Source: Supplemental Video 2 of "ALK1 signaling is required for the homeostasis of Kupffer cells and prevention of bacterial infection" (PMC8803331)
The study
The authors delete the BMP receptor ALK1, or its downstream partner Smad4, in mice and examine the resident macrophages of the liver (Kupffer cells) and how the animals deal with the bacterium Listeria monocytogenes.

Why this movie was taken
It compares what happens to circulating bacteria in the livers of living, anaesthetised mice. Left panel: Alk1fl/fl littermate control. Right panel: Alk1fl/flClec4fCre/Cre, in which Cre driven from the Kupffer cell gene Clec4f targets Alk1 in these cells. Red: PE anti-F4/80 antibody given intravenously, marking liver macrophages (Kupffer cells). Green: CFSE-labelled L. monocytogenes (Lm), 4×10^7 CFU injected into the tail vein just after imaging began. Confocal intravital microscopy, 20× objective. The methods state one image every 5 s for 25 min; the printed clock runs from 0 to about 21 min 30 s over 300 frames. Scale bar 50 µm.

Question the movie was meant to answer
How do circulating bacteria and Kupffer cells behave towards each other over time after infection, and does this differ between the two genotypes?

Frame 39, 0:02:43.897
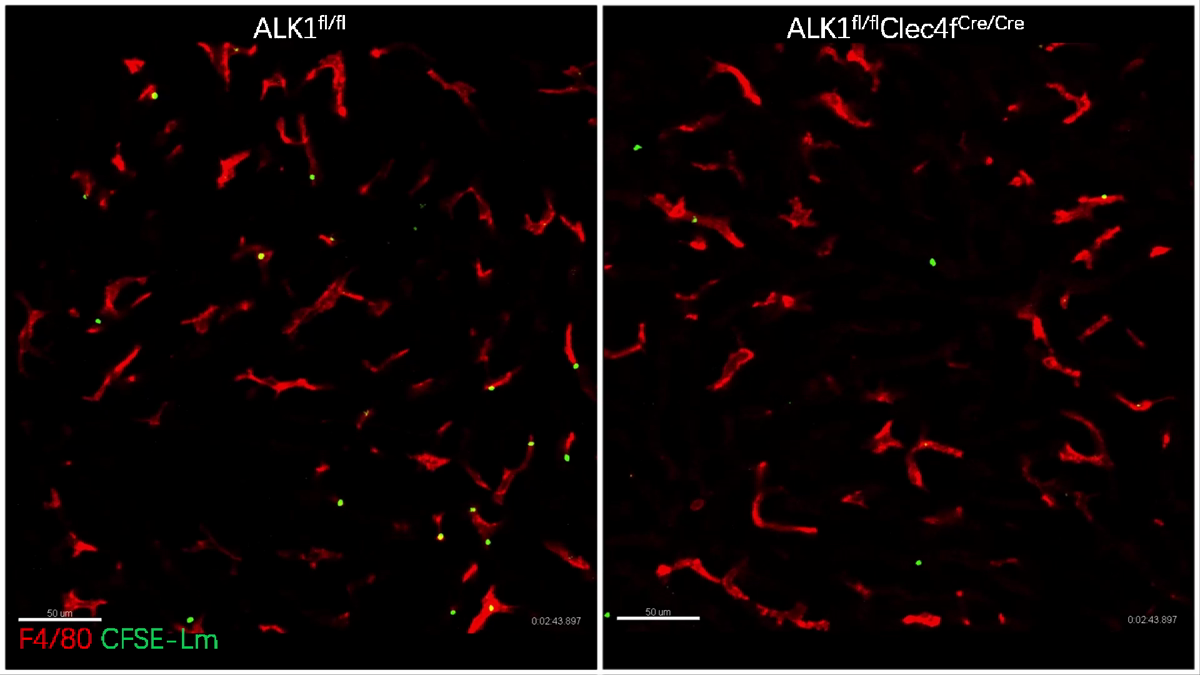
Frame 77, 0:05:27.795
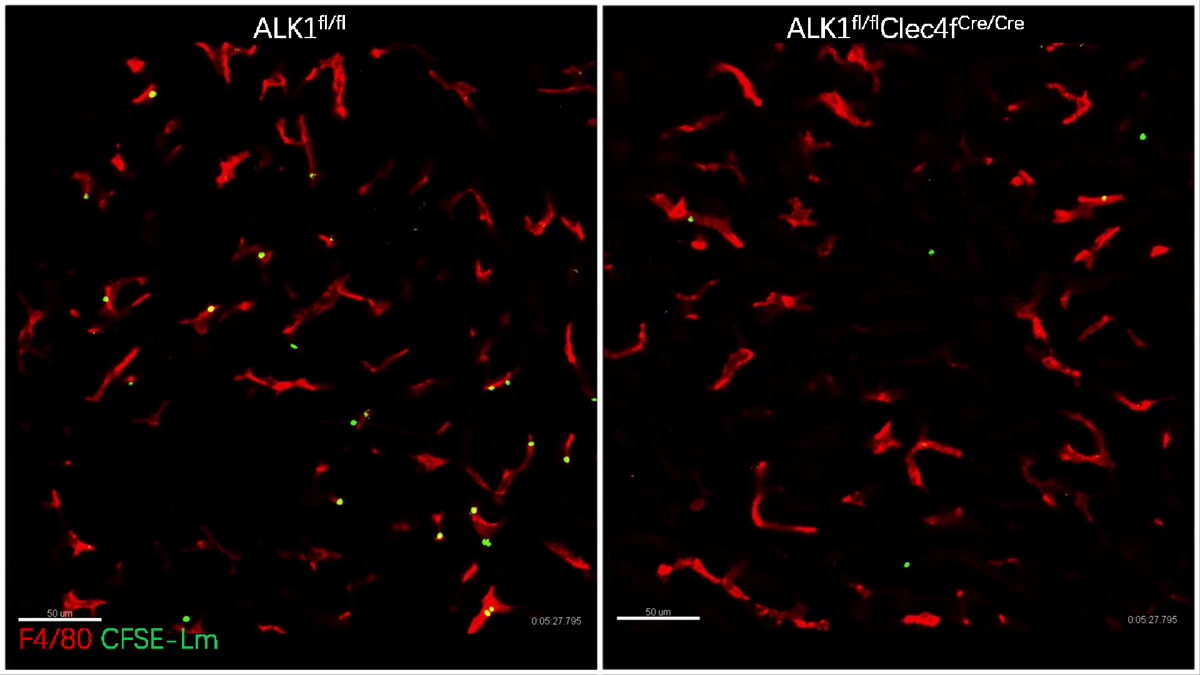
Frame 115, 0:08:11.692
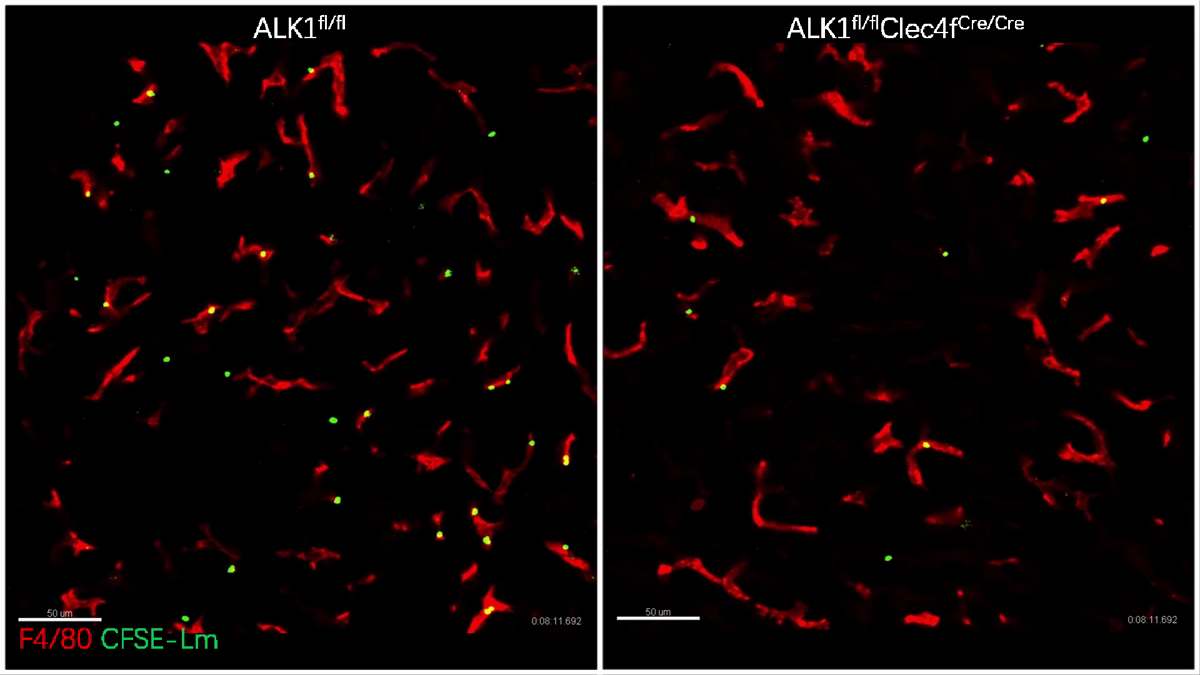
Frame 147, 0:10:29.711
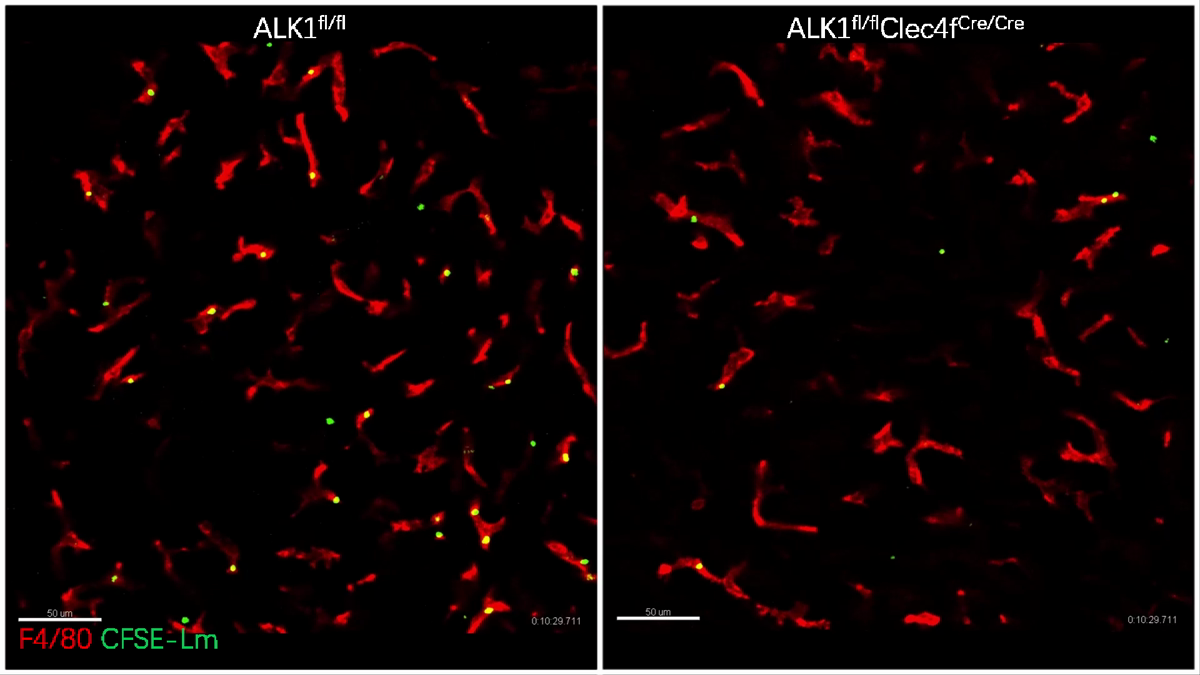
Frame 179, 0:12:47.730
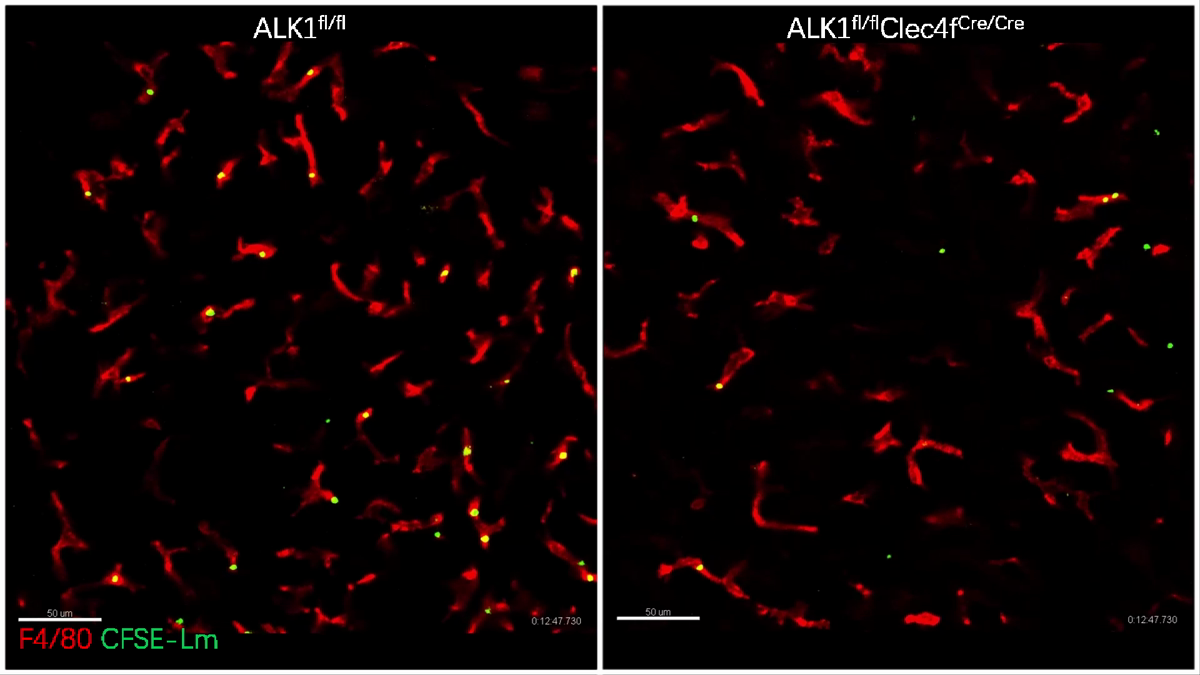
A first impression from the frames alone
A lone bacterium creeps and rocks for many minutes away from visible macrophages. Frames: one CFSE spot can be followed from about 2:43 to about 14:44. It shifts roughly 25 µm overall with small back-and-forth moves, while nearby macrophages do not move in step. Freely flowing bacteria are gone in one or two images, so this is far too slow for free flow. Inference: it may ride on a crawling unlabelled leukocyte or a platelet, creep along endothelium, or be rocked in a nearly stagnant sinusoid. This could be a secondary trap when Kupffer binding is weak.

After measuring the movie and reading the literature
Lone bacterium creeps then rocks in liver
In the liver of a mouse whose Kupffer cells were targeted for ALK1 loss, one injected bacterium stayed about 12 minutes in one small stretch with no visible macrophage around it, creeping and then jerking back and forth along a line; slow drifting also occurred in the control, but this rocking away from macrophages was seen in only two bacteria, both in the targeted liver.

What holds this bacterium could not be tested: blood flow, endothelium, platelets and leukocytes were not labelled, and there is one optical plane. Nor can one animal per panel show that ALK1 loss matters.

What is seen is one clear event. A bacterium appears in the lower middle of the ALK1-targeted liver at frame 38, slows, and is followed through frame 206, with flickers to about 230. It ends 24 µm from where the track starts, while the tissue around it drifts about one pixel and the spot covers 38. Almost no F4/80 surrounds it.

Its motion has two regimes. For nearly five minutes it goes one way: creep at 5.6 µm/min, a pause of over two minutes, then 20 µm/min. Then it rocks, jumping up to 7.3 µm between frames, mostly between two places about 7 µm apart; 98% of the movement lies on one line, along a faint lane that looks like a sinusoid. Fast two-way jumps suit passive rocking of a weakly held or sluggishly flowing particle better than crawling. The early creep could still be carriage by a leukocyte. No brief spot crossed the lane while it was there, but only 2.6 were expected, so stagnant flow is not shown.

How general is it? Among spots tracked at least 12 frames with little F4/80 around them, 6 of 12 in the targeted panel and 2 of 10 in the control moved 6 µm or more; over three movies, 10 of 37 in knockouts and 8 of 67 in controls. In the control, one bacterium left the edge of a macrophage, slid about 16 µm and stayed. So slow travel does not need ALK1 loss. Against that reading, the counts lean to knockouts (p 0.20 and 0.06; 0.009 and 0.004 if macrophage-bound spots are included, which mostly reflects capture). Strong rocking is rarer: 2 of 12 against 0 of 10, and only the focal spot is unambiguous. Slight rocking also occurs on F4/80-positive spots, one per panel. The other movies are too coarse to judge rocking.

The paper plots only bacteria captured by Kupffer cells, and its neutrophil data are from two hours. Off-macrophage motion is not described in what I read. Borrelia dragging along skin vessels is the nearest opened case; minutes-long creep and rocking in liver is what remains new. A secondary trap is one possibility among several. Plasma, endothelial, platelet and Ly6G labels with fast z-stacks would decide.

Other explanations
1. Carried by an unlabelled crawling leukocyte (28%): for, creep-pause-creep at 6-20 µm/min; against, two-way jumps of 7 µm per frame are too fast for crawling (established knowledge) unless the bacterium swings about its carrier. A mixed case, carried then rocked, is possible. 2. On a dim or out-of-plane Kupffer cell (12%): for, single plane, fading spot; against, local red near zero and no visible macrophage process moving with it. 3. Tissue motion or scan artefact (<2%): local drift ≤1.1 px against 38 px of travel. 4. Several bacteria in turn (about 3%): gaps at 112, 148 and 192 and paired dots leave some room. 5. Caused by ALK1 loss: cannot tell. Slow travel is present in control, so it does not require ALK1 loss. But the counts lean towards the knockouts: 6 of 21 tracks against 2 of 47 in this movie (Fisher p 0.009), 10 of 60 against 8 of 180 over three movies (p 0.004). Among low-F4/80 tracks only, the fairer comparison, 6 of 12 against 2 of 10 (p 0.20) and 10 of 37 against 8 of 67 (p 0.06). Tracks in one animal are not independent; one animal per panel.

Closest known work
Nearest: PMC2542414 (opened in passages), Borrelia tethers, drags and adheres along skin vessels of living mice. Same: bacterium held and creeping along a vessel. Differs: skin, spirochete, dragging takes 3-20 s per 100 µm. Left as new: minutes-long creep and two-way rocking of one Listeria in liver. PMC9342791 (opened): Klebsiella captured by Kupffer cells or flowing through sinusoids; no creep in passages read. PMC12705745 (opened): pneumococci tether to or pass Kupffer cells; cites Wang 2023 on sinusoidal endothelium and vaccine-elicited capture (not opened). PMC4192594 (opened): neutrophils crawl in skin capillaries and impair perfusion; bacteria on a bead. PMC13722319 (opened): review, no such motion in passages read. PMC4972575 (Wong 2013) could not be opened.

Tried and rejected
Tissue drift rejected; no duplicate frames. Genotype effect tested: neither shown nor excluded; my first version played the lean towards knockouts down. Rocking census (≥3 steps >1 µm each way, main movie): low F4/80 2 of 12 targeted, 0 of 10 control; on F4/80 one in each panel, ranges only 1.5 and 2.8 µm, so small rocking is not unique to free bacteria. The second rocker (x 1104, y 375) has 9 and 3 steps, macrophage nearby and local red correlation of only 0.57. In the control slide, focus later shifted (local correlation 0.37), after the slide itself. Lane-crossing test inconclusive. First census failed on a file name. Searches without a direct match: checks.

